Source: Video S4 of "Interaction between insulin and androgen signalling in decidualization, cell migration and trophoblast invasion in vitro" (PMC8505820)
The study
The authors take primary human endometrial stromal cells from healthy volunteers, decidualize them in culture with MPA and db-cAMP for 6 days, with or without insulin and/or androgens, and test decidualization markers, cell size, cell migration and trophoblast invasion.

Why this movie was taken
It is one of four co-culture invasion movies (decidualized only, plus insulin, plus DHT, plus both). Here the stromal cells had 100 nM insulin and 1 µM DHT during decidualization. One spheroid made from 3,000 HTR-8/SVneo cells (an immortalized first-trimester trophoblast line) was placed on the confluent stromal layer in fresh medium without decidualization agents, insulin or DHT. Single panel, unlabelled phase contrast, IncuCyte S3, 4x objective; no fluorescent marker. The printed clock runs from 0 to 24 h, about one distinct image per hour; the paper describes a 16 h assay. Scale bar 400 µm.

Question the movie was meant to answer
How do the spheroid's outline and area on the stromal layer behave over time after this pretreatment?

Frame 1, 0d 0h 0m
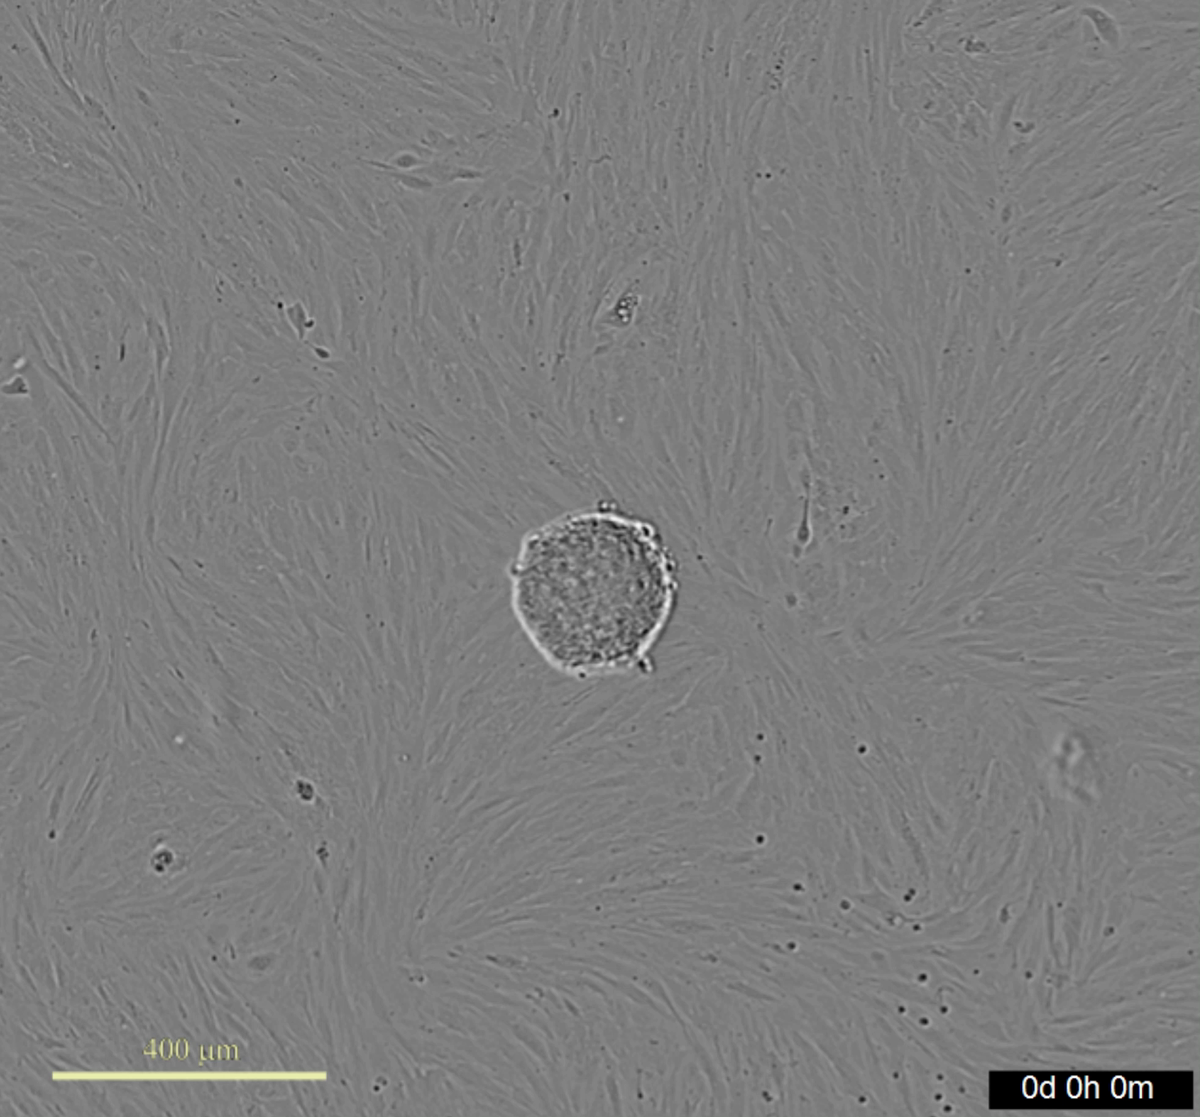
The model pairs two partners of early implantation: a confluent sheet of human endometrial stromal cells, standing in for maternal decidua, and a spheroid of HTR-8/SVneo trophoblasts, standing in for the invading embryo side. In vivo, progesterone and cAMP signalling turn stromal fibroblasts into rounder, secretory decidual cells that both attract and restrain trophoblast. In other work, stromal motility was needed for blastocysts to invade a decidualized layer, so spreading depends on both partners [PMC3549986]. Insulin is known to drive FOXO1 out of the nucleus through PI3K and to lower FOXO1-dependent decidual genes, without blocking the change in cell shape [PMC5279782]; androgens act through their own receptor. Because both were withdrawn before co-culture, the assay probes mainly what pretreatment left behind in the stroma.

At time zero the trophoblasts still hold to each other rather than to the stroma. The spheroid is compact, about 235 µm across, with a sharp, refractile rim showing that it stands tall above the thin layer; a few rounded cells cling loosely to its edge, and none extends onto the sheet. The stromal cells form a continuous layer of slender, aligned cells in swirling bundles, with no clearing around the spheroid. The companion layer decidualized without insulin or DHT looks just as slender, so this shape is no sign of an insulin effect; crowding could explain it.

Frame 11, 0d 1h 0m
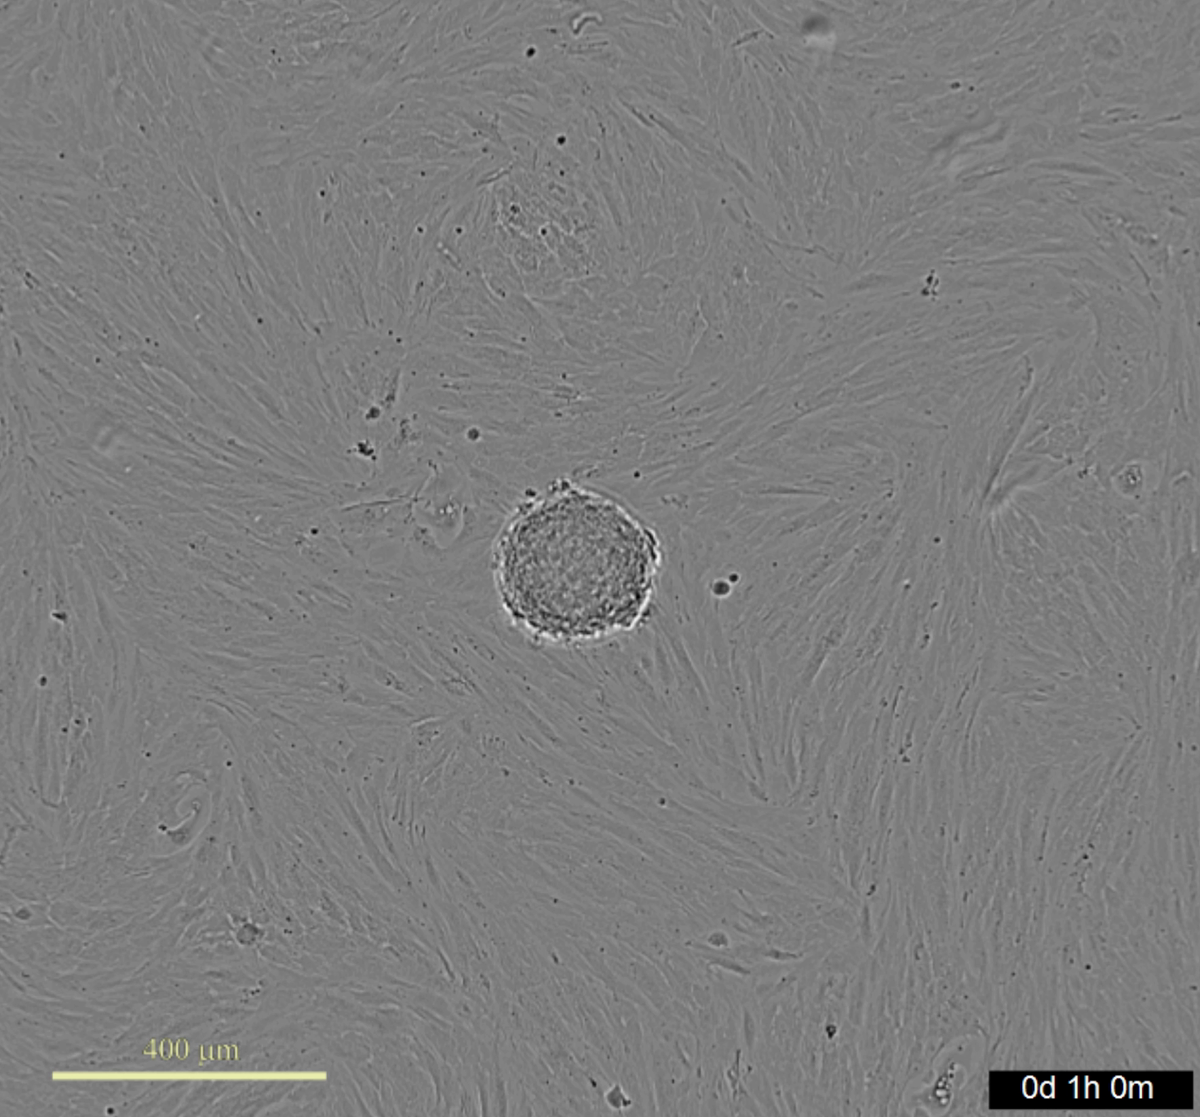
The trophoblasts have not begun to spread, and the spheroid was not anchored when the clock started. It now sits about 1.3 mm away on the same stromal layer: the vacuole-filled cell that was close beside it at time zero is still present, but far off near the edge of the view. A strip of stroma seen at both times keeps its bundles and small cell groups, so the spheroid itself crossed the layer while the view was re-centred on it. At more than a millimetre in an hour, with no leading protrusions, this is far too fast for crawling; it probably rolled or drifted in the medium, or was moved when the plate was handled.

The spheroid's footprint is essentially unchanged at about 240 µm. Its flat facets have rounded off, and its smooth bright rim has become thinner and beaded, with small cells bulging from it. The surface trophoblasts may be loosening and settling onto the stroma, where integrin-based adhesion would have to come before spreading, although rolling or a focus change could also expose a rougher face. No cell extends onto the sheet, and the stroma it now rests on shows no clearing.

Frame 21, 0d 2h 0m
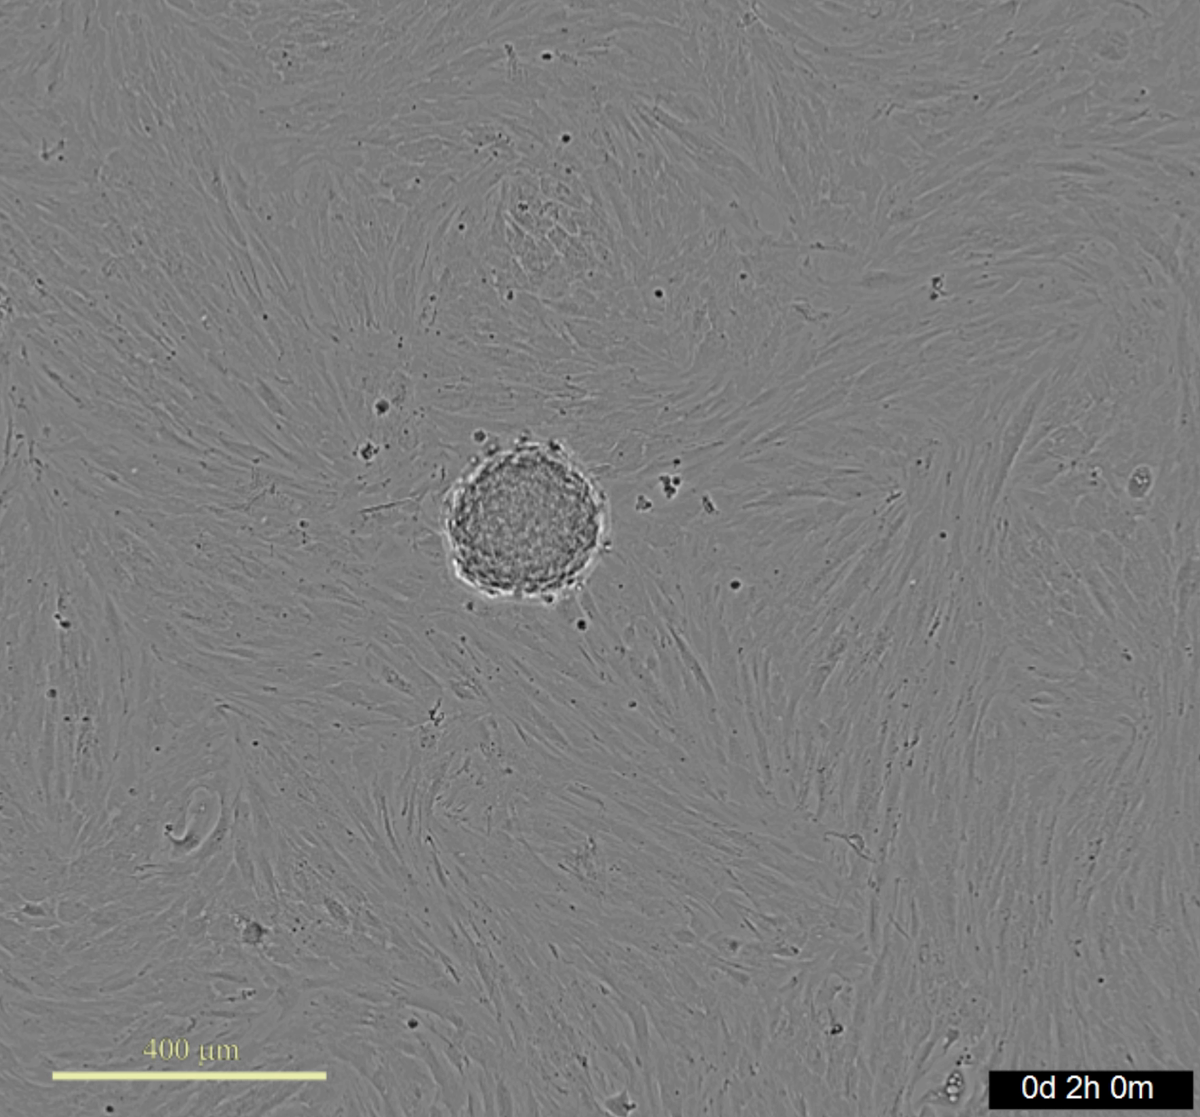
The trophoblast spheroid is still not firmly anchored: it moved as a whole by about 110 µm over a stromal layer whose own landmarks, such as the curled cell and the whorled patch, stayed nearly in place. This is less than a tenth of its travel in the first hour, so it is slowing. A shift this large with no leading protrusions is probably passive rolling or drifting, perhaps from convection in the medium, rather than collective crawling, though weak, transient adhesion could coexist with it.

The spheroid now covers most of the flat, vacuolated stromal cell that lay beside it, and the part of its old site it has uncovered is still continuous stroma. An hour of contact therefore left no visible hole and no trophoblasts spread there. Its diameter remains about 230–240 µm, with more rounded cells at its rim and small clumps nearby. These may be poorly attached or dying trophoblasts shed as it moved, but debris settling from the medium would look similar.

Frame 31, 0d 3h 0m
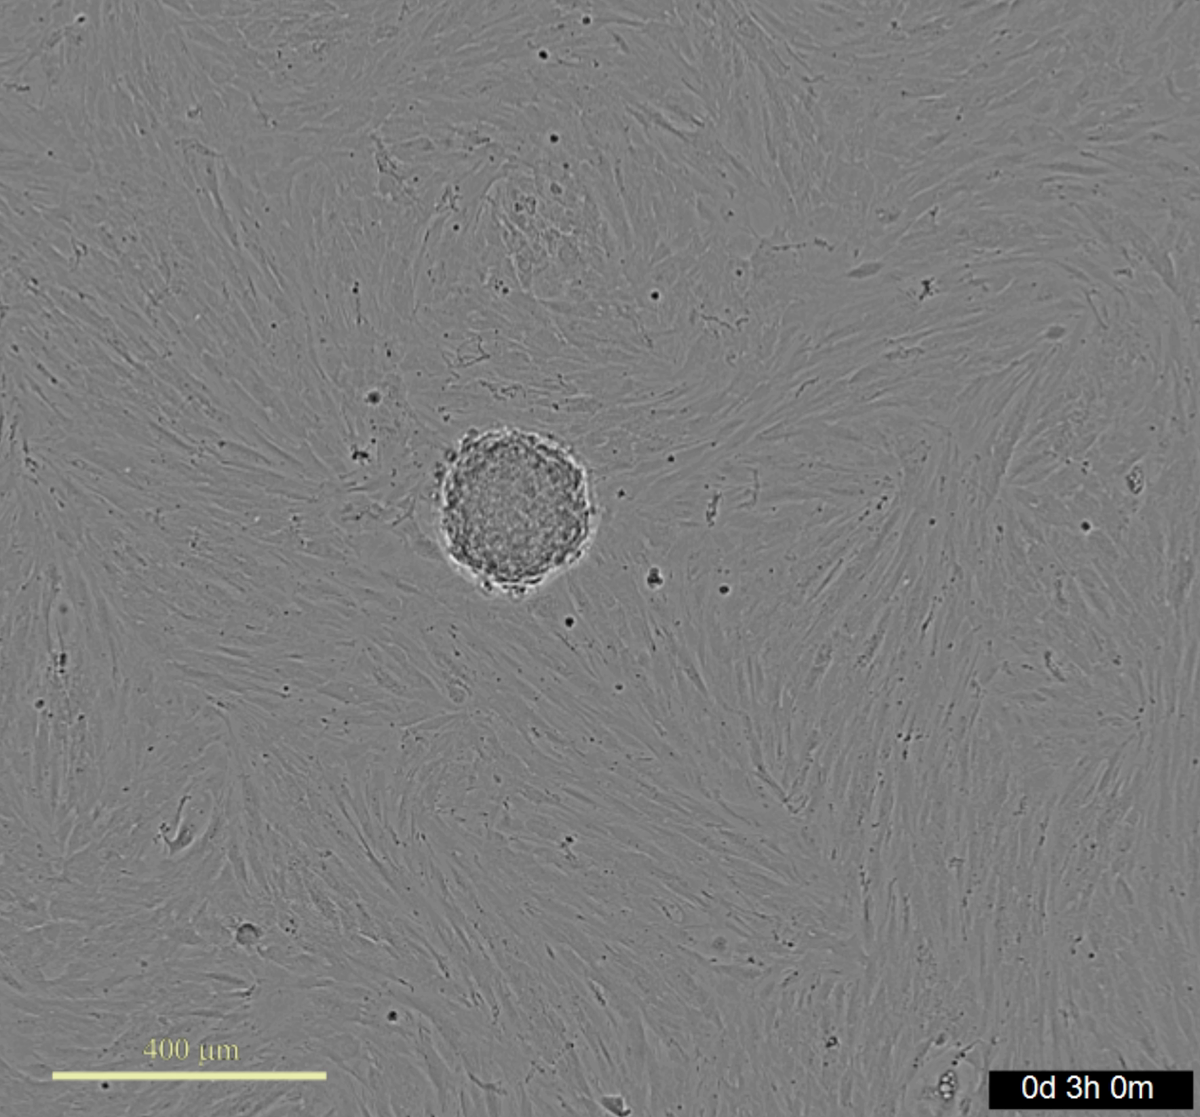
The trophoblast spheroid has probably begun to hold onto the stroma. After allowing for a small shift of the whole field, it moved only about 15 µm relative to the stromal landmarks, against about 100 µm in the hour before. Early adhesion would explain this, although weaker medium flow would leave it just as still.

The spheroid has not spread. Its diameter stays near 230–240 µm, its bright rim shows it still stands tall, and no cell reaches onto the sheet. Cohesion between trophoblasts therefore still outweighs their pull toward the stroma. Rounded cells remain along its edge, while the nearby clumps have changed position, which fits loose cells or debris rather than invading cells.

The stroma remains continuous, but more fine, dark, branching lines now mark it, some outlining cell borders. These may be ruffling or slightly retracting stromal edges; a focus change could also sharpen them. They are scattered well away from the spheroid too, so they do not show a local clearing response.

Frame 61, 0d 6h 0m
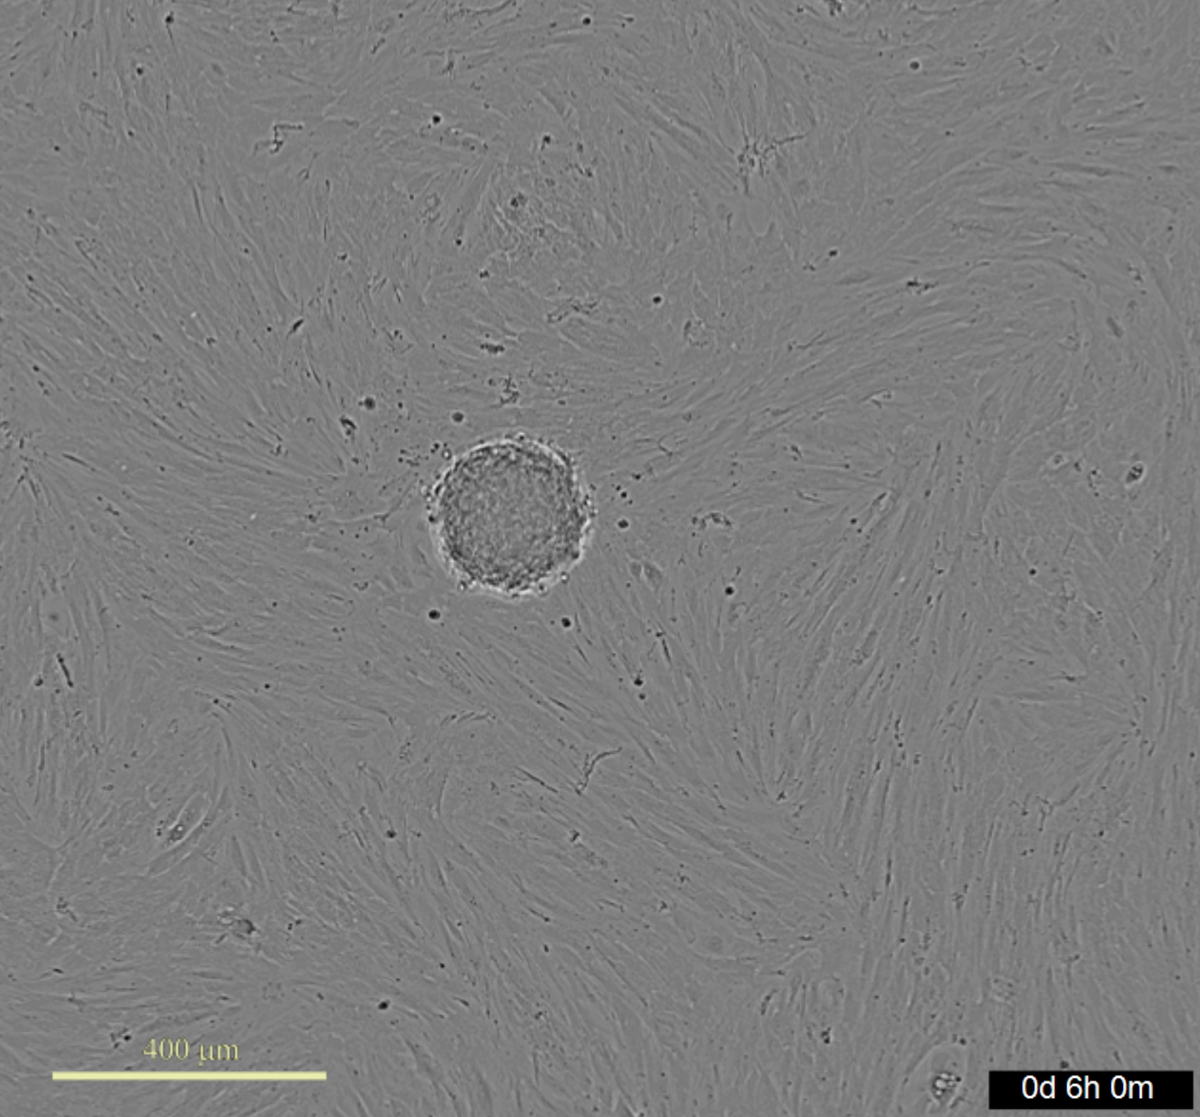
The trophoblast spheroid now behaves as if it is attached. Over three hours it stayed within about 10 µm of its place relative to the curled and vacuole-filled stromal cells, which strengthens the case for adhesion, although calmer medium could still contribute. It has not spread: its diameter remains about 235–240 µm, its rim is still tall and refractile, and no trophoblast sheet extends onto the stroma. Small round bodies dot its edge and the nearby stroma, probably shed cells or blebs.

One clump I suggested was loose cells or debris now looks alive. It elongated, then flattened in place into what look like two pale, spread cells beside the spheroid. These may be stray trophoblasts settling on the stroma, but a stromal cell dividing and respreading could look similar.

The stroma's dark, branching lines appear, change shape and fade within hours across the field, favouring active cell edges over a focus effect alone. The layer remains closed around the spheroid.

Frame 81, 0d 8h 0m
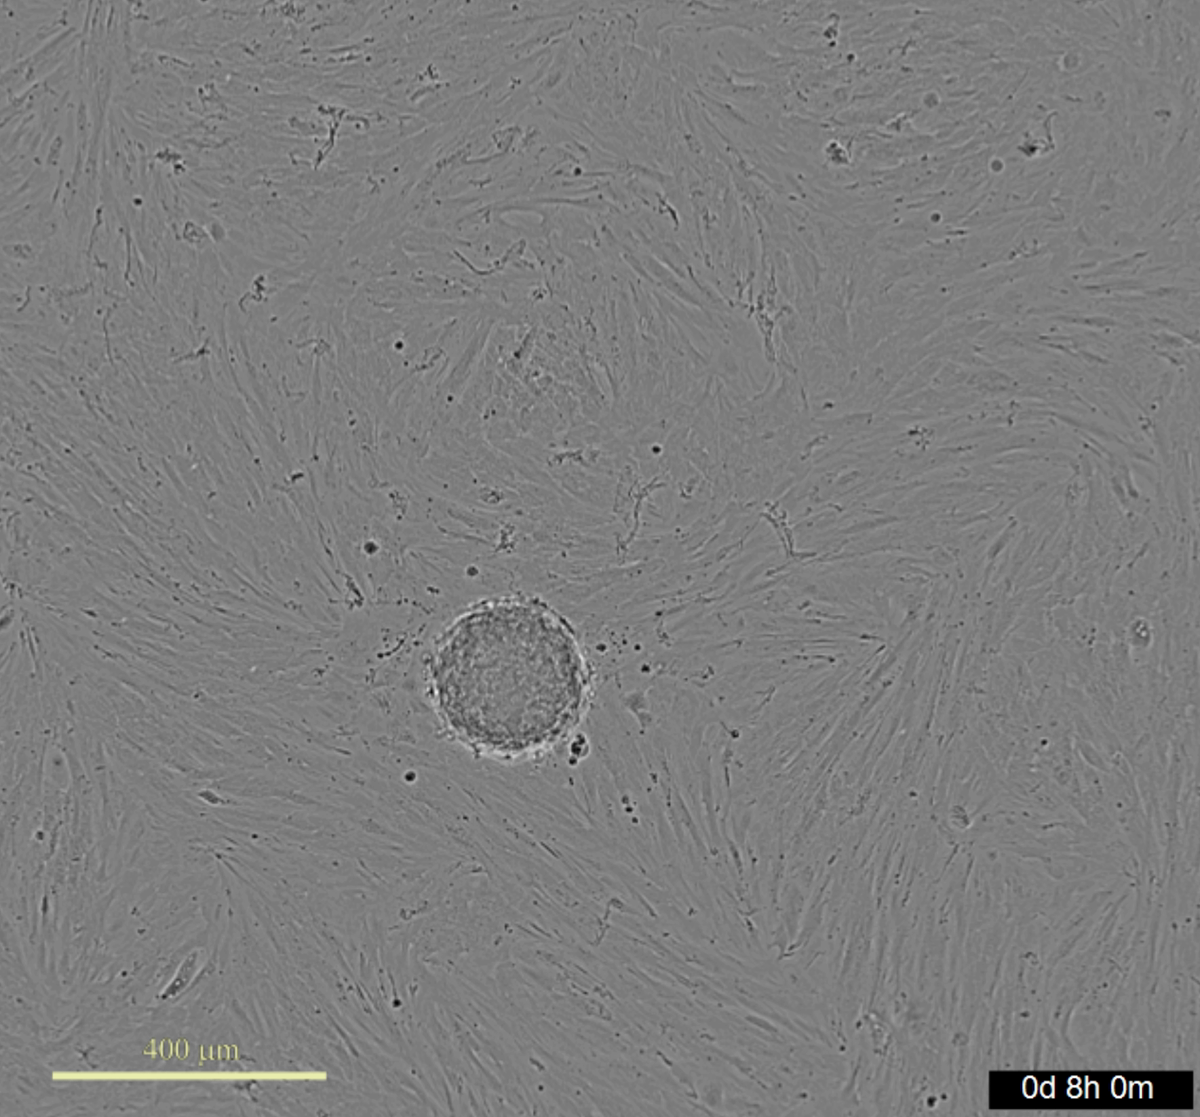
The trophoblast spheroid remains cohesive and has not begun to invade. It moved about 20 µm relative to the stromal landmarks in two hours; the far larger apparent jump is a shift of the whole field. A displacement this slow fits a loosely attached aggregate being tugged by cells beneath or creeping over them, though slow rolling remains possible. Its diameter stays near 235 µm, with a tall, refractile rim and no trophoblast sheet, so cohesion still dominates.

A cluster of dark, rounded bodies now sits against its margin. This could be a blebbing, dying cell, or loose round cells that have collected there. The pale cells beside the spheroid changed shape and shifted roughly 25 µm, opposite to the spheroid's drift, which supports living, motile cells without settling whether they are trophoblast or stroma.

New branching lines, some persisting over an hour, suggest that stromal cells are remodelling their edges or contacts. The layer remains closed, with no clearing around the spheroid.

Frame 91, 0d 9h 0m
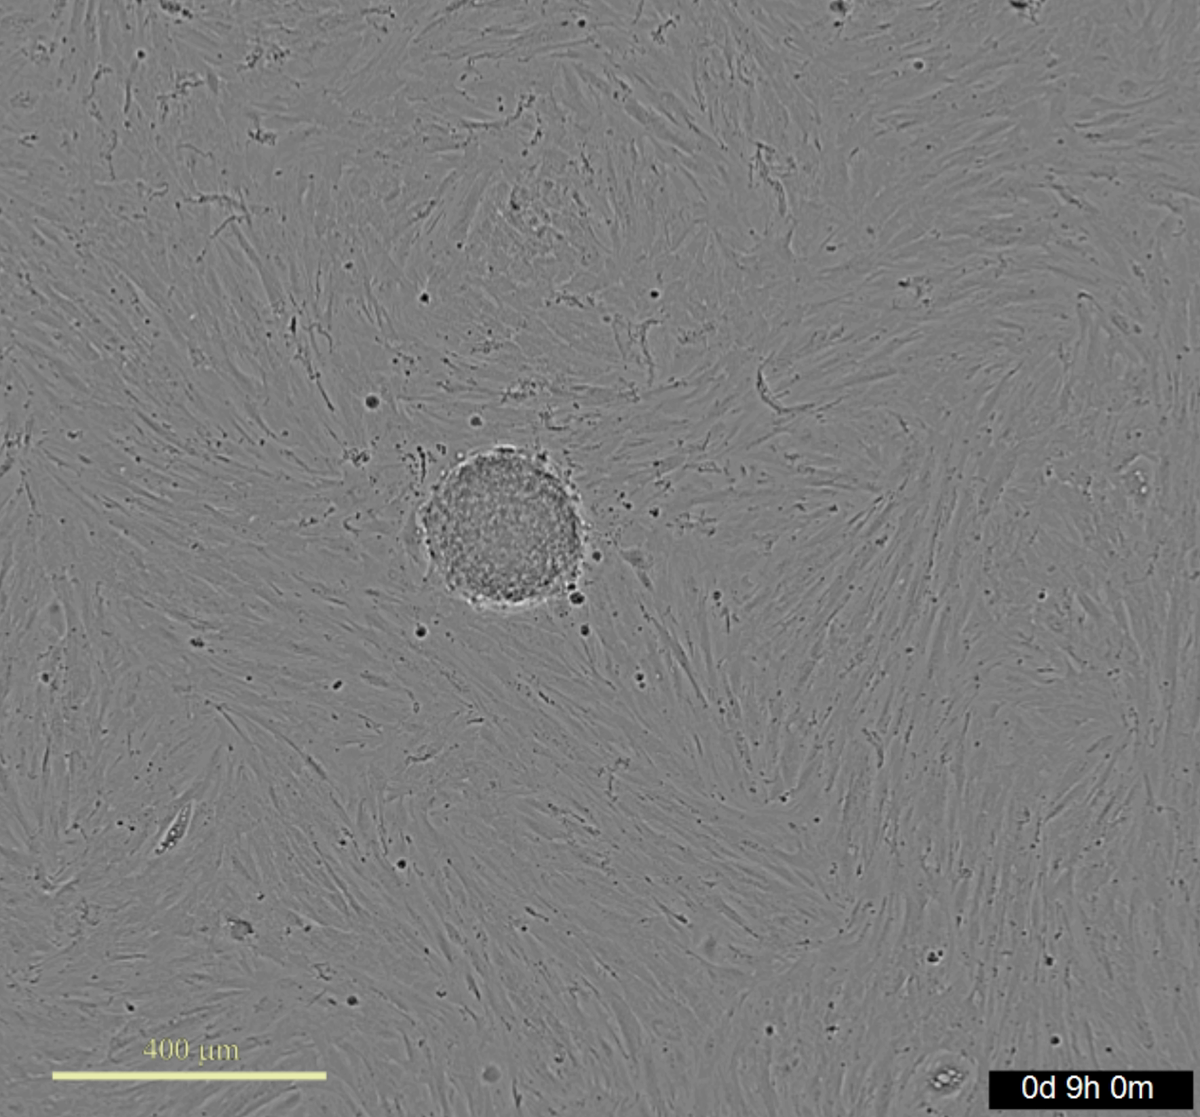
The trophoblasts may be starting to flatten at their contact with the stroma, but the spheroid has not clearly begun to spread. It held its place to within about 10 µm of the stromal landmarks, once the large shift of the whole field is allowed for, so attachment still looks likely. Its diameter is about 240 µm, within the earlier range, while its bright rim has thinned and a faint, flat fringe shows on one or two sides. Surface cells pushing out short lamellae would produce this, though a small focus change could too. Only lasting outward growth would count as spreading.

The dark cluster at its margin has partly separated into single round bodies, which favours loosely held cells or debris over one dying cell. The pale, flattened cells stay beside the spheroid, still without a clear identity.

Two branching stromal lines persisted at their sites while changing shape, as active cell edges would. No gap opened in the surrounding stroma.

